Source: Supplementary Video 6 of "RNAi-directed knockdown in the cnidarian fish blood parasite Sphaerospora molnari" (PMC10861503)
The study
The authors isolate blood stages of the myxozoan S. molnari, a microscopic cnidarian parasite, from the blood of infected common carp. They keep them in short-term culture and soak them in double-stranded RNA against two unusual actin genes, ACT1 and ACT2, to test what these genes do in the cells, including in their movement. The blood stages have a cell-in-cell organisation: a primary cell containing secondary cells, which can contain tertiary cells.

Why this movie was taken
It is the untreated control after 24 h in culture, with no dsRNA added, for comparison with ACT1 knockdown and non-target GFP dsRNA cells at the same time. It is a single panel of live, unlabelled cells in a 96-well plate, seen by transmitted light on an inverted microscope with a 40× objective; there is no fluorescent marker, and grey tones show only optical contrast. The methods give 29.97 frames per second for 60 s in total; many frames in the file are repeats. No clock is printed. Scale bar 5 µm. The "VEED.IO" text is a video-editor watermark.

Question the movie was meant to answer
How do untreated blood stages behave after 24 h in culture, in terms of movement, shape and cell surface?

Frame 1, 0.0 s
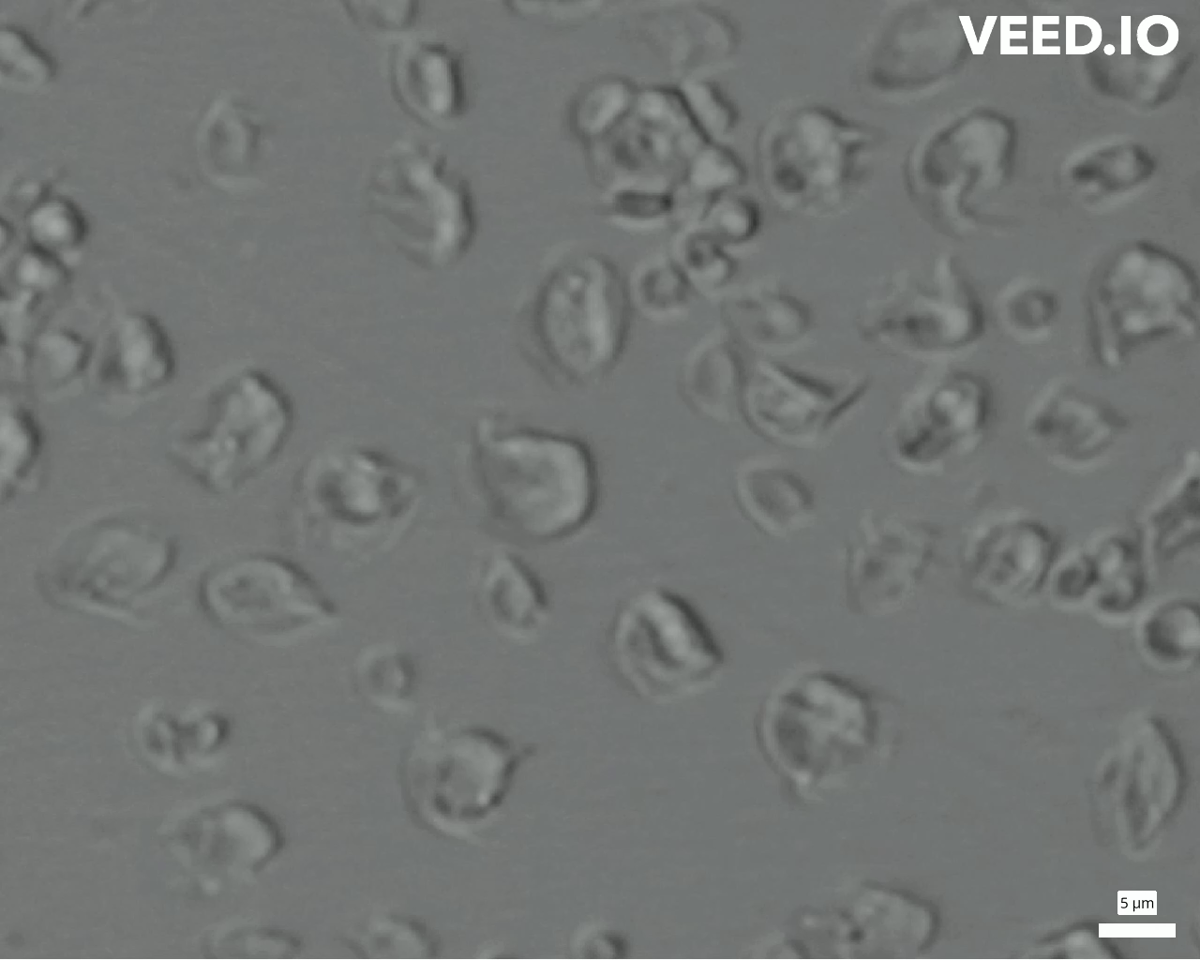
These are blood stages of *S. molnari*, a cnidarian reduced to a few nested cells: a primary cell carries secondary cells, which may hold tertiary cells. In earlier work, folds that rise and retract on the primary cell kept the parasite tumbling about its own axis almost on the spot, and an actin inhibitor and a myosin ATPase inhibitor each disrupted the movement; stages with blocked actin were bound by more host leukocytes and lysed more often (PMC5159882). Actomyosin beneath the membrane is therefore the likely motor, and the study asks what ACT1 and ACT2 contribute. These untreated cells, 24 h in culture, set the baseline.

The population looks structurally intact and strongly polarised. Many cells, roughly 5–9 µm across by the scale bar and so at the small end of the published range, have one smooth, rounded side and draw the other out into points, flaps or a curved tail, and one cell in the close-up carries two divergent spikes. Such asymmetry suggests cortical force concentrated on part of the surface, though one still frame cannot show whether the folds are moving. Rounded bodies inside several cells fit enclosed secondary cells, but unlabelled optics cannot separate these from vacuoles or granules. Smaller, smoother discs may be younger or released stages, or residual host cells. Some cells adhere in clusters, while most sit apart, free to deform.

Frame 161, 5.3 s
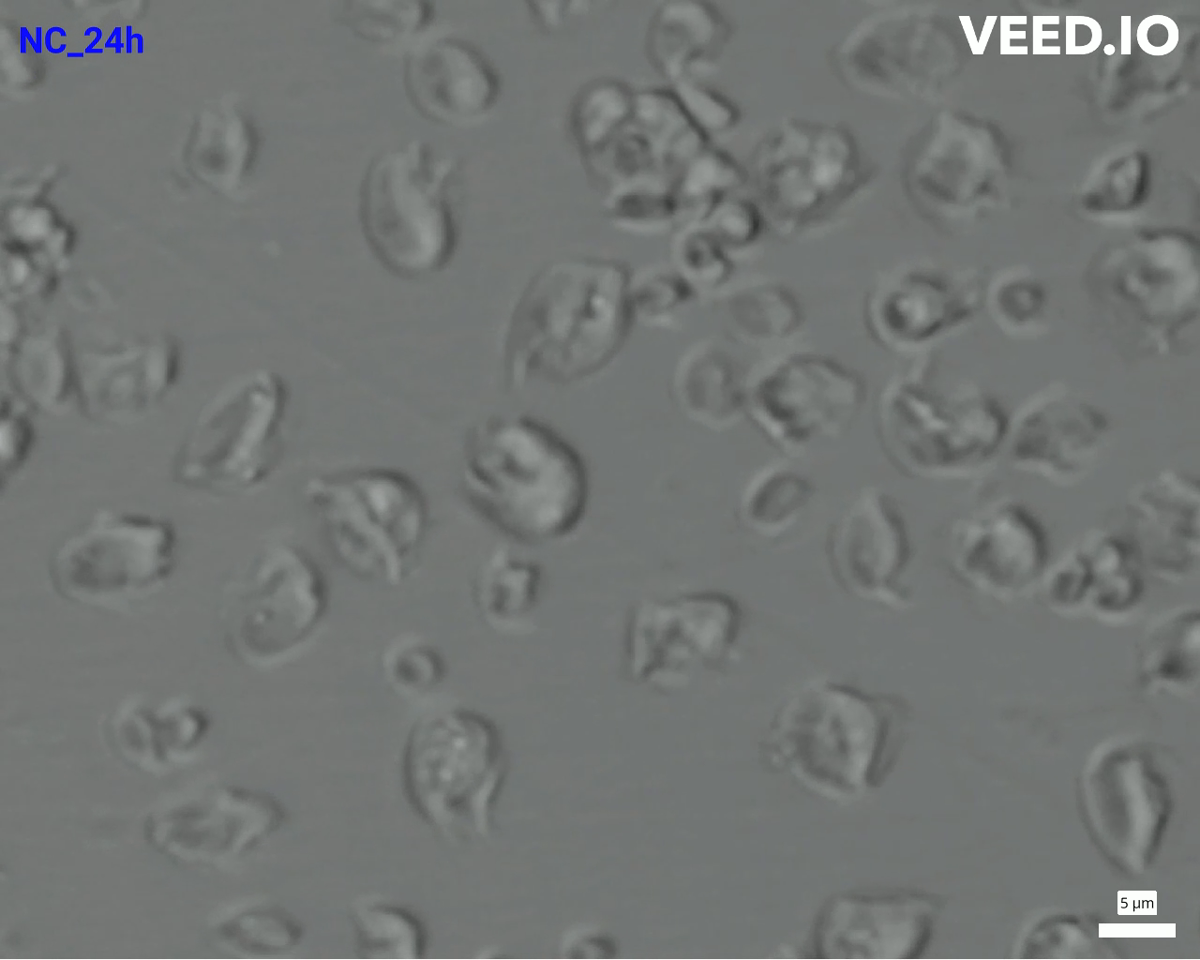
The parasites are fully motile after a day in culture. Nearly every separate cell rebuilds its outline within about a second, yet most stay within about a cell width of where they began. The two-spiked cell pulls its points in, narrows into a lens by 0.9 s and is rounded with a ruffled surface by 5.3 s, so its spikes were transient folds. Other primary cells repeatedly extend and withdraw flaps or points, on different sides and out of step with their neighbours. That independence argues against fluid flow or vibration as the cause.

Such quick reversals fit the behaviour described in earlier recordings of this parasite, in which folds appeared and were taken back within 0.5–1 s and turned the cell about its own axis (PMC5159882). Actomyosin beneath the membrane probably drives them, and turning accounts for some of the changes in outline. Because the folds do not push the cell steadily in one direction or grip the plate firmly, this work yields little travel. A small round disc among these active cells barely changes, consistent with a residual host cell or a quiescent stage, and the large cluster's core also holds its arrangement.

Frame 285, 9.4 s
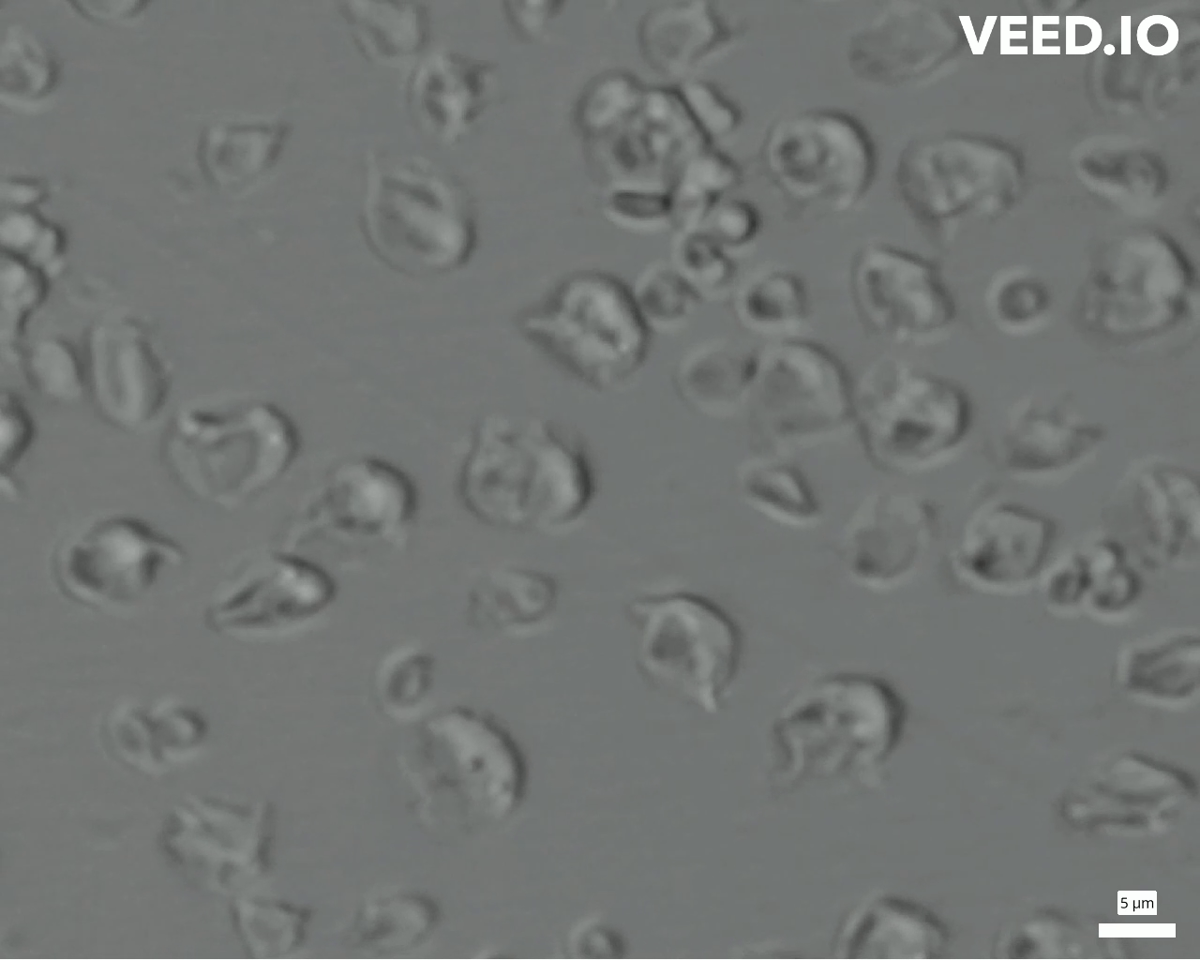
The parasites keep reshaping without pause, but individual folds turn over faster than the polarity of the cell that makes them. In one large cell, points and fringes come and go along the same flank from about 6.7 to 9.4 s while the opposite side stays smooth. An active side can therefore persist for seconds, probably where cortical actomyosin activity is concentrated. It is not fixed, since another cell has its tail on one side at 5.3 s and a frayed margin on the opposite side by 9.4 s, through turning or repolarisation.

A neighbour draws its broad crescent into a compact, spiked body by 6.7 s, then rounds up, while a dark inclusion, possibly a secondary cell, stays recognisable inside.

One small disc sharpens into a point and rounds again, which favours a small motile parasite stage. A similar disc remains inert, so its identity is still open.

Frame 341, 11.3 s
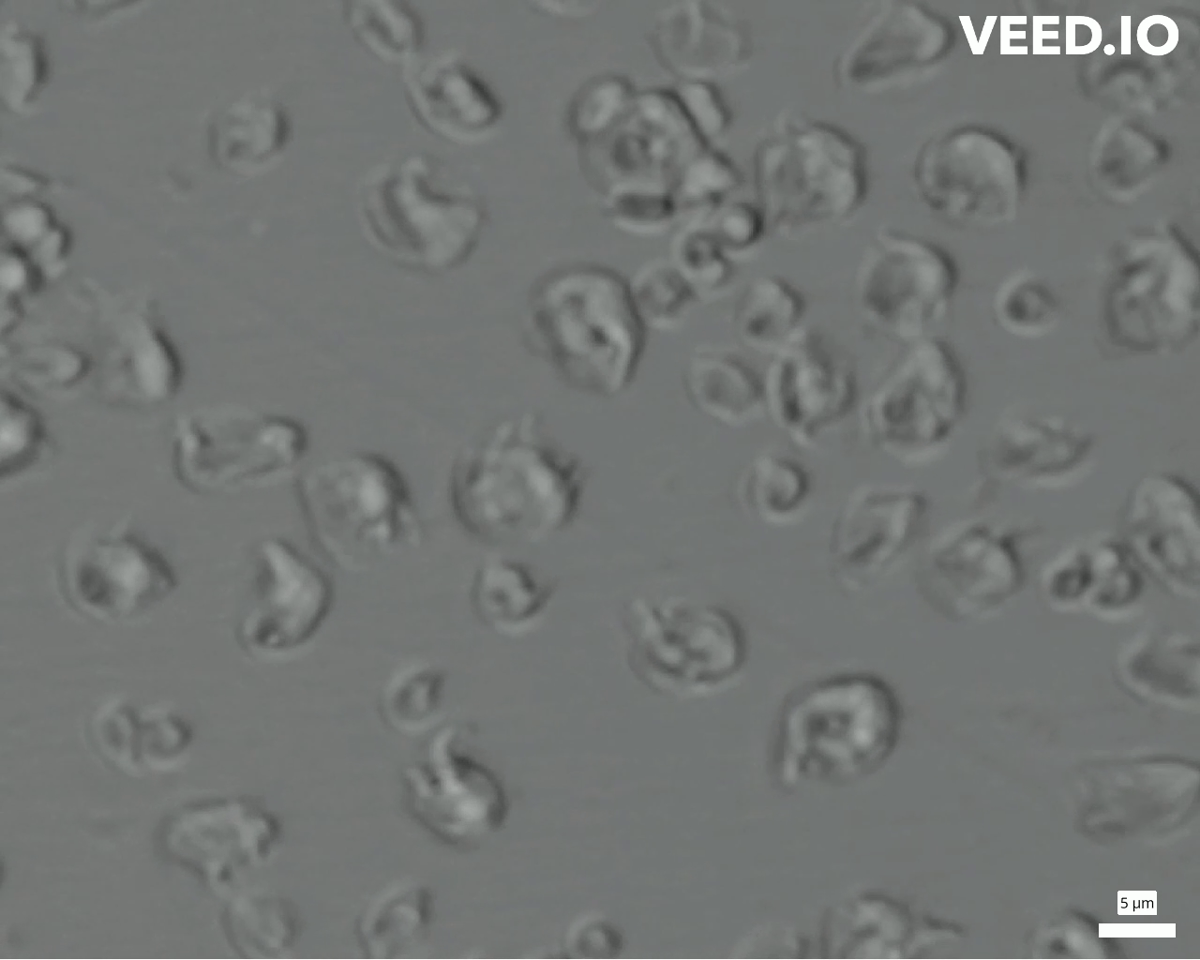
The parasites' broad surface sheets fold and reopen faster than new actin could plausibly build them each time. One cell spreads a thin sheet within a thick, curved rim at 10.4 s, narrows to a bent wedge with a point at 10.7 s, reopens at 11.0 s and is bean-shaped by 11.3 s. If playback is real time, its edge shifts a few micrometres in about 0.3 s, whereas fish keratocytes, among the fastest crawling cells, advance only about 10 µm per minute (PMC5159882). Existing membrane folds are therefore probably bent or swung by cortical contraction, with turning adding to the effect; a myosin ATPase inhibitor disrupts this movement in other work on the parasite (PMC5159882).

Active sides also move. A neighbour trails strands on one flank at 9.4 s but carries a fringe on the opposite flank by 11.0 s. A larger cell rounds up at 10.1 s, then raises a projection elsewhere. Another keeps protruding from one flank, its fringe gathering into a single tail before shortening by 11.3 s.

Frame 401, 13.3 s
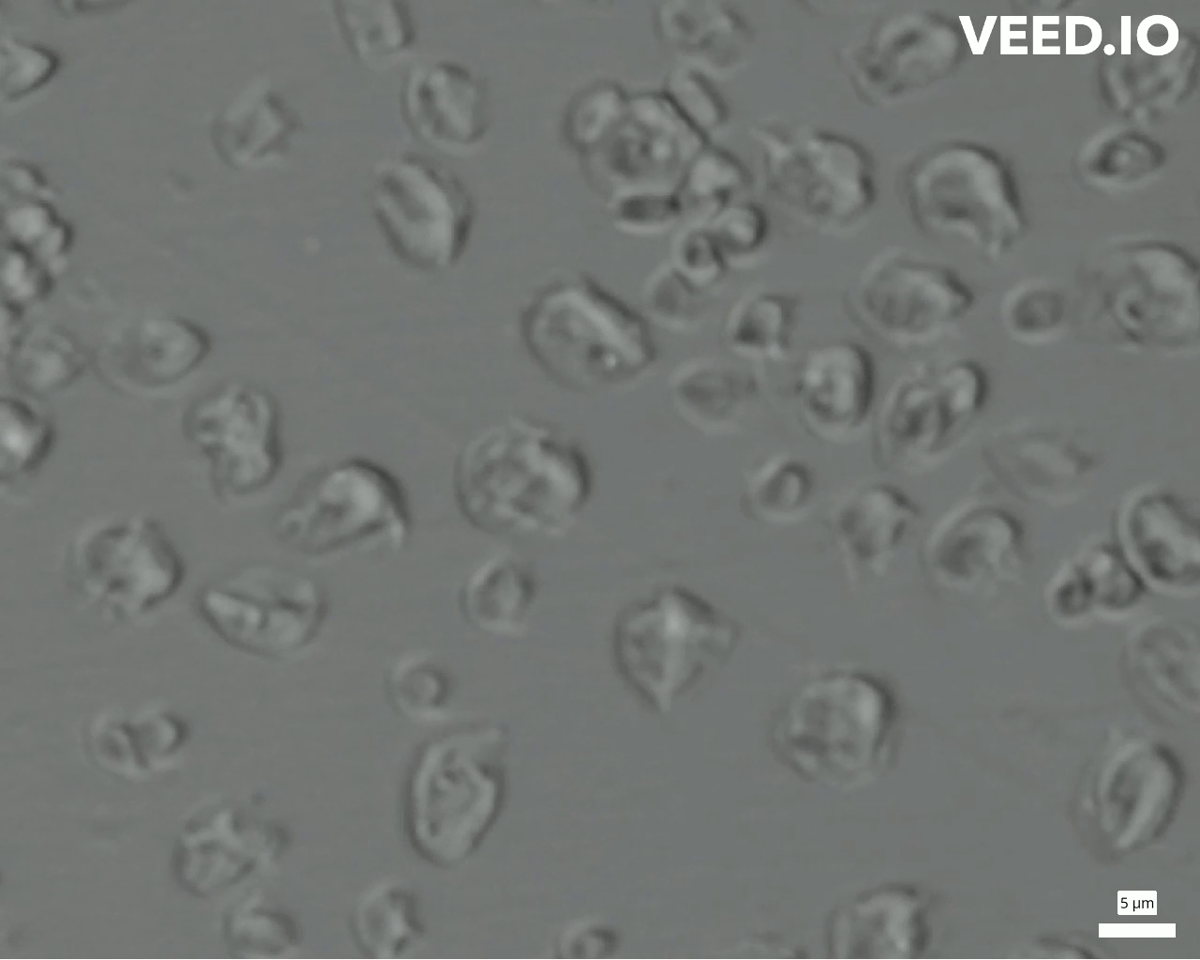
The parasites are folding their surface in three dimensions, so the active region is not confined to the visible rim. One primary cell takes in its finger-like projections and is a compact oval by 11.6 s. It then spreads a thin sheet on one side, and by 13.0 s ridges converge across its face; at 13.3 s it is a diamond with a central ridge ending in a point. Probably the cortex is gathering slack membrane into pleats, although turning could bring existing folds into view.

The large cell beside it curls a hook at 11.6 s, rounds up, throws fingers out at 12.3 s and rounds again, so a whole cycle takes under a second. Another flattens into a faint oval about 8 µm long against a smaller neighbour, then compacts to about 5 µm wide and separates. Swelling and shrinking by water flow seems unlikely at this speed; flattening, contraction or rotation fits better. That contact made no lasting bond, whereas the large cluster's core stays together.

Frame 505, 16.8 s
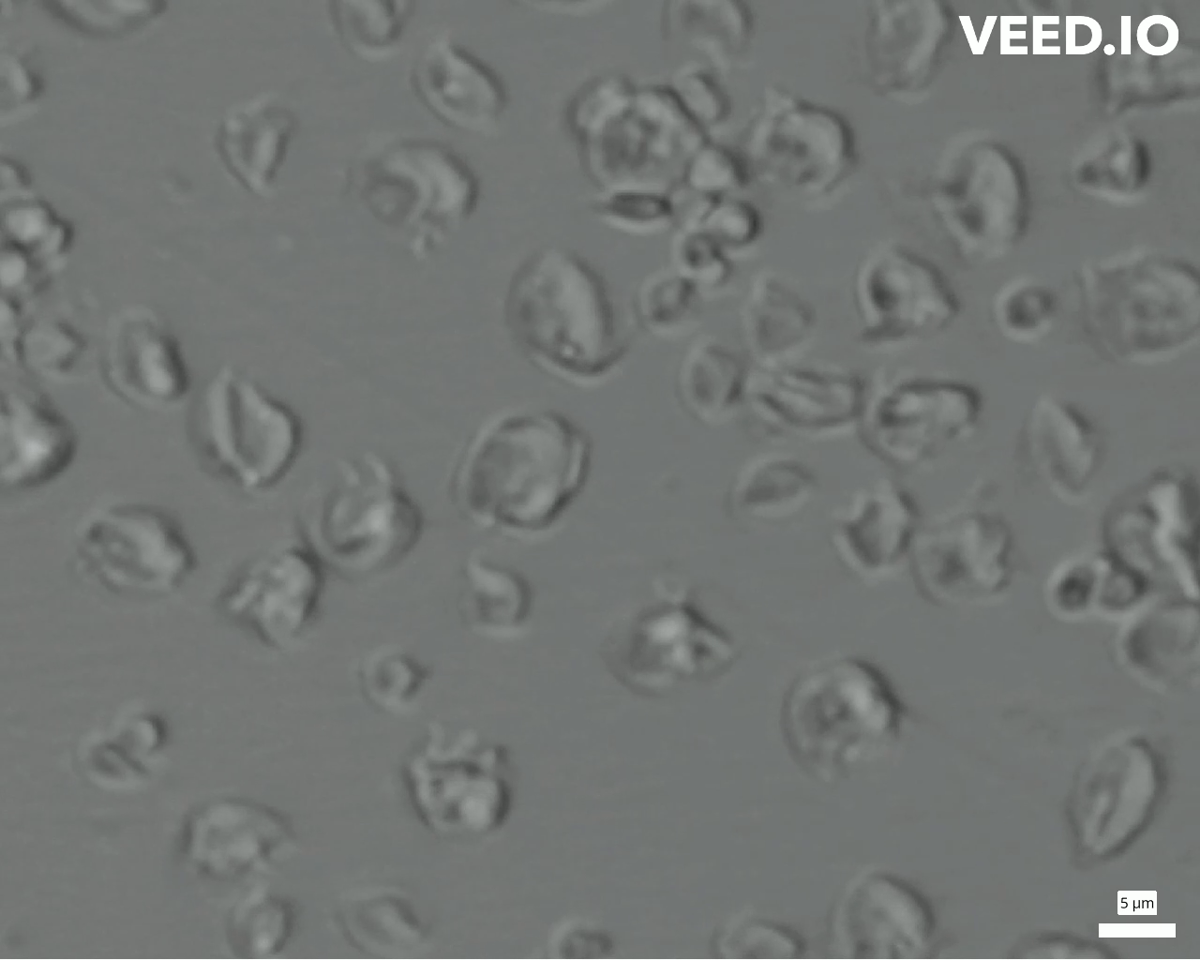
The parasites keep two rhythms: folds change within half a second, while the active side holds or turns over seconds. One cell with a smooth, convex back draws its concave flank into a long tail at 13.9 s, arches into a two-pointed horseshoe at 14.5 s, with a faint sheet between the points, then becomes an oval with its hollow side roughly an eighth of a turn round by 16.2 s. Whole-cell turning or a drifting zone of cortical contraction would both fit. Another keeps one active flank throughout, its single horn at 15.0 s giving way to a crown of fingers by 16.8 s while the opposite side stays rounded. One polarised region can therefore make different protrusions, probably by pleating the same membrane differently.

A thin thread trailing from a third cell is gone by 15.0 s. Two neighbouring cells touch at about 14.4 s, are apart by 15.0 s and meet again end to end as they elongate, one creased lengthwise, so their contact comes and goes rather than acting as a firm bond. One small stage hollows into a crescent, further evidence that some small cells are motile; another disc still barely deforms.

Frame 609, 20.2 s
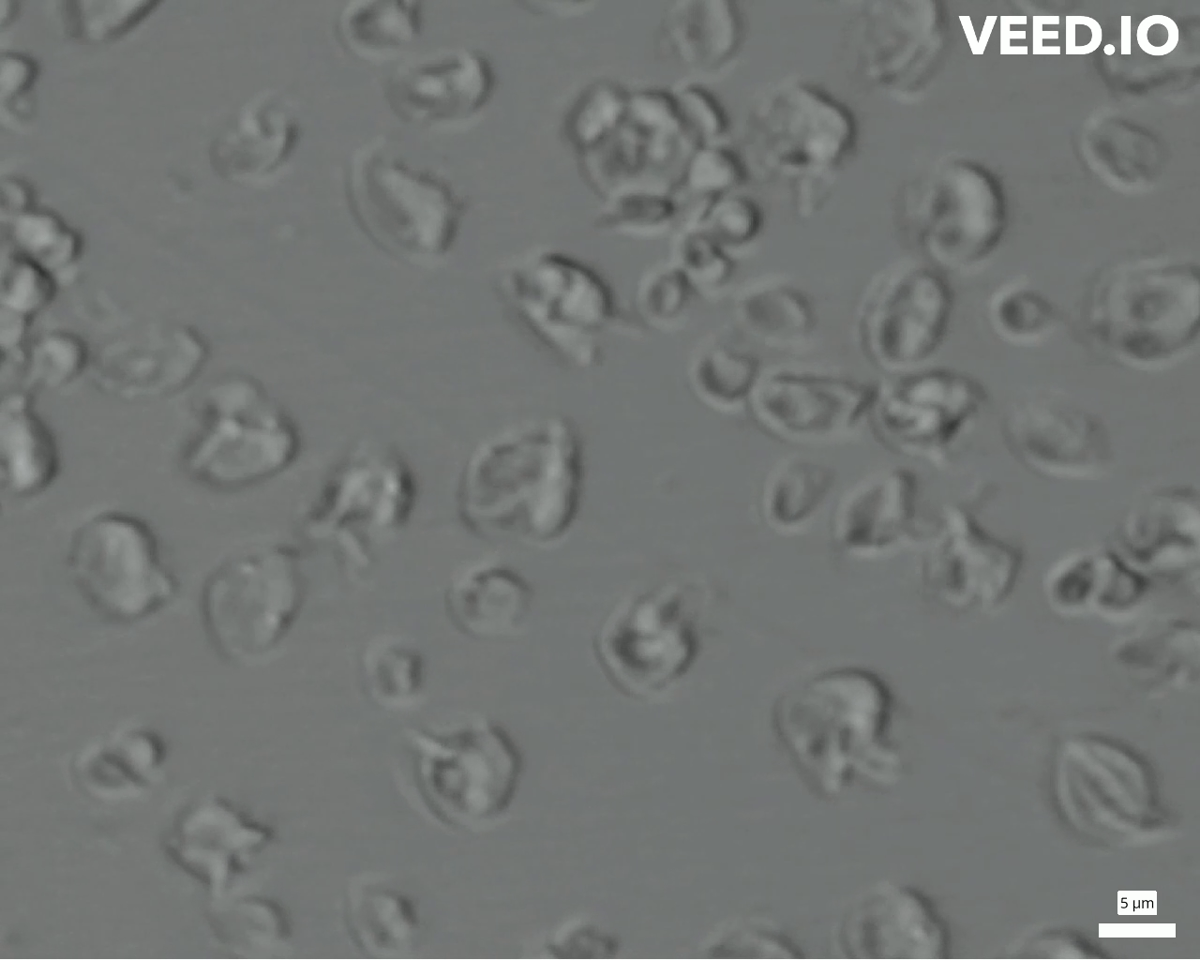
The parasites keep cycling between smooth and pleated states, and how long a fold lasts varies between cells. One large primary cell has a nearly smooth rim at 17.9 s, then builds a fringe on one flank that becomes several finger-like lobes by 20.2 s, while its opposite side stays domed. Another cell throws out a strap about 5 µm long at 18.5 s, is compact by 19.7 s, and is a tapered wedge at 20.2 s. A third arches into a hook at 17.9 and again at 19.1 s, with its convex back on the same side, so a polarised cortex can probably contract repeatedly without being reset.

The two touching cells still meet but reshape independently: one narrows to a wedge, spreads into a ruffled disc at 18.5 s, then gathers into a pleated body by 20.2 s. Their contact has not visibly restrained their surfaces. A small cell alternates between elongated and round, which could be tumbling as much as deformation. A nearby disc and two small paired bodies barely change, again arguing against bulk flow.

